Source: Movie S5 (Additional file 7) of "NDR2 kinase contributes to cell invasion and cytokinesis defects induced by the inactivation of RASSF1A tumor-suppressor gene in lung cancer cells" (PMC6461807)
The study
The authors use siRNA to silence RASSF1A, a tumour-suppressor gene often inactivated in lung cancer, in cultured human bronchial epithelial cells, and test what this does to cell movement, signalling and cell division.

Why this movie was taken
It is part of the live imaging of division. The cells are HBEC-3 transfected with siRNA against RASSF1A; a separate movie shows cells given a non-silencing control siRNA (siNeg). It is a single greyscale transmitted-light view with no fluorescent marker or colour. Cells were kept on coverglass-bottom dishes at 37 °C in 5% CO2 and imaged with a 20x or 60x objective (which one is not stated for this movie). The methods give images at 2-min intervals, but the file has only 13 frames and no printed clock, so the real time between these frames is uncertain. No scale bar is visible.

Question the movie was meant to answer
How does a cell with RASSF1A silenced go through division and cytokinesis, and with what timing?

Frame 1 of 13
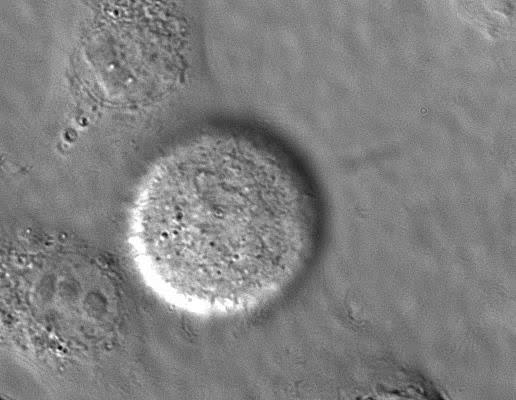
The large cell at the centre is a human bronchial epithelial cell that has rounded up for division, with its cytokinesis machinery not yet visibly engaged. Its flat neighbours are in interphase: they stay spread on the glass, and the one to its lower left shows a clear nucleus with nucleoli. The central cell instead stands as a near-perfect sphere, its strong edge shading reflecting steep sides, and I see no nuclear outline or nucleolus in its granular cytoplasm. That fits mitosis after nuclear envelope breakdown, probably prometaphase or metaphase, although unlabelled chromosomes and spindle cannot be resolved well enough to stage it. A detaching or dying cell could also round up, but this one shows no blebbing or shrinkage.

In animal cells generally, actomyosin tension and osmotic pressure drive rounding, giving the spindle room to align chromosomes. After anaphase, the central spindle and astral microtubules focus RhoA activity at the equator, where an actin-myosin II ring constricts; ESCRT-III later severs the remaining bridge.

RASSF1A is a scaffold that binds microtubules and acts upstream of Hippo-family kinases including NDR, so its silencing could disturb the spindle, furrow or abscission. The smooth, unfurrowed cortex here gives the starting point for following those steps.

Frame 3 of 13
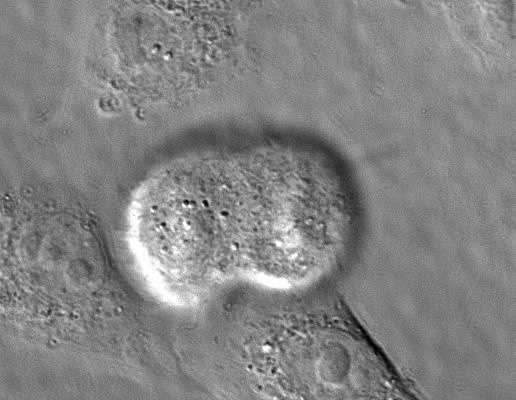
The cell has left metaphase-like rounding and begun cytokinesis. It first lengthened into an oval with flattened flanks and no indentation, while a paler zone appeared on each side of its middle. These zones are probably the separating chromatid masses and the spindle regions around them, meaning anaphase, so frame 1 was probably late metaphase. Only after that did the equator cave in between the two future daughters.

An actin-myosin II ring, switched on by RhoA, probably drives this ingression. The furrow is lopsided: it is deep on the flank facing the interphase neighbour that has crawled in below, and only a shallow dent opposite. One-sided furrowing also occurs in normal cultured cells, where uneven adhesion or ring activity can cause it, so it is not by itself a RASSF1A effect. If silencing worked in this cell, losing RASSF1A did not prevent elongation or furrow initiation; completing constriction and abscission remain untested.

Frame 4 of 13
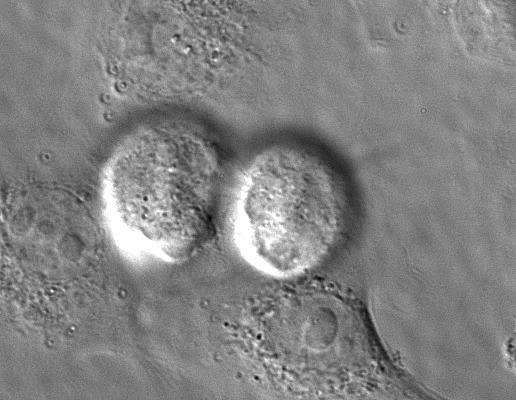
The contractile ring has finished, or almost finished, closing: one lobed cell has become two rounded daughters with a visible gap between them. The shallow flank caught up, so the lopsided furrow of frame 3 did not stall or regress. The daughters look similar in size, suggesting a roughly central cleavage plane, and both stay tall and rounded with no clear nucleus, so they have not yet respread.

Ingression is not abscission. In other cultured epithelial cells, a thin microtubule-filled bridge with a midbody usually outlasts the furrow, often by an hour or more. Here the left daughter draws out into a dark, blunt corner facing its sister, possibly the base of such a bridge, but I cannot trace a continuous strand; it may be out of focus. The left daughter's lower edge is also lobed, perhaps reflecting uneven cortical tension or blebbing.

If silencing worked, RASSF1A loss did not block furrow closure in this cell. The open question is whether the daughters stay apart.

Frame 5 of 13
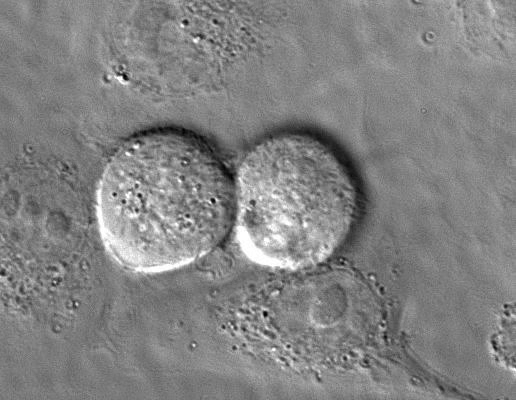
The two daughters have rounded out and moved back against each other, closing the gap of frame 4. The left daughter has lost its lobed edge and blunt corner and is now nearly circular, which suggests its cortical tension has evened out as the furrow's pull ended. The corner was therefore more likely a passing cortical deformation than a bridge base, although a bridge could be hidden in the contact.

This is probably re-contact rather than furrow regression: deep notches remain on both sides and a distinct boundary separates the two cytoplasms. Relaxing cortices, cell-cell adhesion or a short tethering bridge could bring the daughters together; sharper focus may exaggerate the change.

A thin, wavy membrane sheet now lies at the left daughter's base near the cleft, possibly the first ruffle of respreading. Neither daughter shows a clear nucleus, and both remain tall, so return to interphase shape has barely begun. Abscission cannot be judged.

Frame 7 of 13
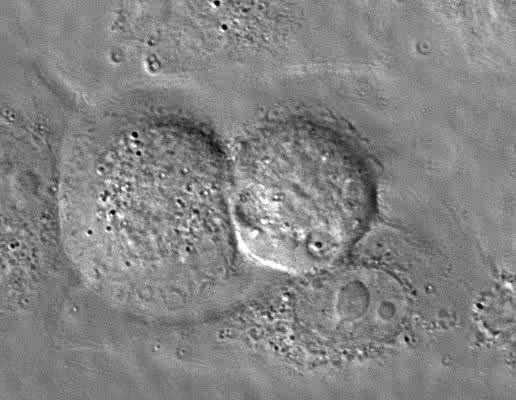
The daughters are leaving mitotic rounding and re-adhering to the glass, the left one well ahead. Its steep edge shading has mostly faded as it flattened, and a broad, granule-poor lamella now surrounds its organelle-rich centre. This supports reading the earlier basal sheet as a first respreading ruffle. In other cells, mitotic exit lowers cortical tension and lets integrin adhesions rebuild, while Rac- and Arp2/3-driven actin pushes the margin outward; that is probably happening here.

The right daughter stayed tall at first, then began to flatten, with ruffles along its free upper margin and a thin process, perhaps a retraction fibre, at its outer flank. Why it lags is unclear; local adhesion could differ, and unequal respreading alone is not evidence of a RASSF1A effect.

The boundary between the sisters persists as they press together, further favouring re-contact over furrow regression. Neither shows a convincing nuclear outline, and any midbody bridge would be hidden in the contact, so abscission remains unjudged.

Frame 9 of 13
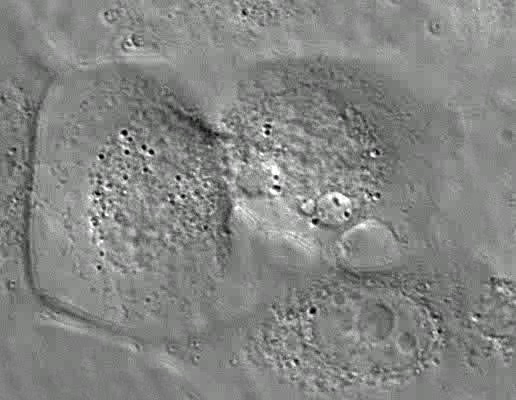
The daughters are now mostly out of mitotic rounding, and the right one has largely caught up: its steep flank shading faded first, then its thin margin widened over the free glass away from its sister. Its lag was therefore a delay, not a failure to respread. The left daughter is squaring off as its lamella meets the neighbour beyond it, probably because cell contact now limits actin-driven spreading there. Granules stay concentrated centrally, but I still see no convincing nuclei or nucleoli.

A round vacuole in the right daughter enlarges and holds dark particles that change position, so it is probably fluid-filled, perhaps a macropinosome or autolysosome. Beside that cell, a clear patch changes from a wedge to a smooth lobe, either a neighbour's protrusion or a closing gap; the earlier "retraction fibre" may have been its border.

The line between the sisters was still traceable along its length just before, but now it is sharp only at the upper and lower clefts. Between them, over roughly a quarter of the original cell's diameter, granular cytoplasm of the two daughters abuts with only a weak edge. Flattening alone could soften a contact, so this neither shows nor excludes furrow regression. No bridge is resolved, and abscission is unproven.

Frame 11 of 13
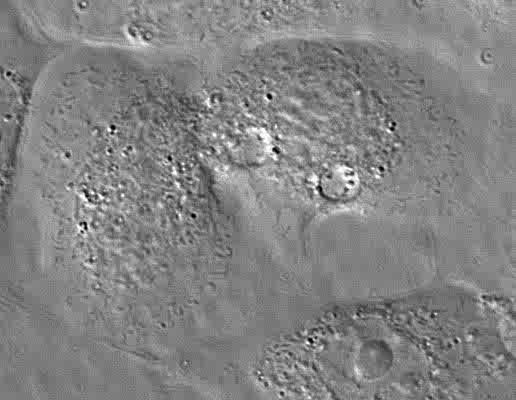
The division furrow's trace is being lost on one side as the daughters finish respreading: the upper cleft has become shallower, and granular cytoplasm now runs from one daughter to the other below it. The stretch with no clear edge has grown from about a quarter to about a third of the original cell's diameter, while the lower cleft stays sharp. The cells may be flattening and overlapping there, or the furrow may be regressing after an incomplete cut. A fused cytoplasm cannot be told from a blurred contact without a membrane or content marker, so abscission stays unproven.

The left daughter has lost most of the dark shading at its outer edge as it thinned, and its granules have spread slightly, perhaps carried outward on a rebuilding microtubule array. An arc of granules rims a streaky oval area in the right daughter, possibly where its nucleus is reforming, but I see no nucleoli like those of the neighbour below.

That neighbour has drawn away while the clear patch beside the right daughter has enlarged. A widening cell-free gap now fits better than a closing gap, though a very thin lamella is possible. The right daughter's vacuole persists at similar size, its inner particles still rearranging.

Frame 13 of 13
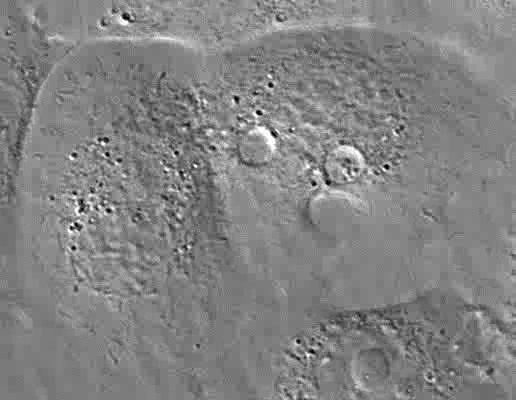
By the end of the movie the daughters are flat and largely back to interphase shape, but they may no longer be two separate cells. The upper cleft has shrunk to a shallow dip in the outer margin, and granules lie continuously between the daughters beneath it. The stretch without a clear edge is now almost half the original cell's diameter. Only the lower cleft still marks a border, and it lies beside a smooth lamella. Vacuoles and granules remain sharp here, so poor image detail alone hardly explains the missing line. Late furrow regression, giving one binucleate cell, is therefore a real possibility, alongside two thin cells pressed or overlapping at a faint contact; the movie cannot decide.

The left daughter's granules have sorted into an arc around a smoother oval, as its sister's did earlier. Paired ovals, one on each side, would fit two nuclei reforming and pushing organelles aside, which both outcomes predict; neither has a clear envelope or nucleoli.

The right daughter's second vacuole, nearer its sister, has become sharply outlined and round, and both vacuoles look fluid-filled. The clear patch keeps a sharp curved border beside the particle-filled one, but its far side has faded. A thin lamella may be covering the gap, so my widening-gap reading is now uncertain.

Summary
A dividing epithelial cell rounds up, pinches at its equator with an actin-myosin ring, then regains adhesion and flattens; ring, adhesions and chromosomes are inferred here, being unlabelled. The cell stood as a smooth sphere in frame 1, probably in late metaphase. By frame 3 it had elongated and begun furrowing, deeper on one flank. By frame 4 the shallow flank had caught up, leaving two similar-sized, rounded daughters. They came back into contact by frame 5. The left daughter was respreading clearly by frame 7, and the right had mostly caught up by frame 9. From frame 9 the line between them was lost from the middle outward and the upper cleft filled in. By frame 13 both were flat, with granules around smoother ovals that may be reforming nuclei, and granular cytoplasm ran between them over almost half the original cell's diameter.

If frames are 2 min apart, furrowing began within about 4 min, two lobes had formed by 6 min and the daughters were flat by 24 min. That is plausible: human MCF10A epithelial daughters have mostly respread 20 min after anaphase onset (PMC7614879). The interval is still not confirmed.

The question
The movie answers this partly. If silencing worked in this cell, it elongated and furrowed (frame 3), formed two daughters (frame 4), and these respread (frames 7 to 13). Early cytokinesis was therefore not blocked. The end is open: the boundary, continuous through frame 8, was lost over a growing stretch while only the lower cleft stayed clear. Late furrow regression into a binucleate cell and a faint contact between two thin cells both fit. No bridge, midbody or severing is resolved.

The companion movies make the first option worth taking seriously. The siNeg daughters keep a sharp line along much of their contact after flattening. One other silenced cell, filed by the authors as cytokinesis failure, also furrowed into two rounded daughters that came back together and later lost their dividing line. Single cells cannot establish a RASSF1A effect, and the siNeg file, with six distinct images and no clock, gives no timing to compare.

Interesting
First, the sisters separated visibly in frame 4, re-touched by frame 5, then lost their boundary (frames 9 to 13). An unsevered bridge that reopened would explain this, as would relaxing cortices and overlapping lamellae. Re-contact and loss of the line are clear; fusion is a guess. Labelled membrane, tubulin and nuclei, plus photobleaching a cytoplasmic dye in one daughter to see whether the other refills it, would decide.

Second, the sisters respread unequally: the left had a broad lamella in frame 7 while the right was still tall. In MCF10A cells expressing oncogenic Ras, unequal respreading goes with a tilted spindle that leaves one daughter off the substrate (PMC7614879); local adhesion or neighbour contact could also explain it. The lag is clear, its cause unknown. Side-view imaging of labelled spindles and paxillin, with and without silencing, would test it.

Third, the right daughter carries round vacuoles, one with inner particles that move (from about frame 7), and I see none as large in its sister. They could be macropinosomes or autolysosomes, reflecting membrane recovery or stress. I am confident of the vacuoles, but not of their identity. Dextran uptake, LAMP1 and LC3 would distinguish these, and more siNeg cells would show whether silencing matters.

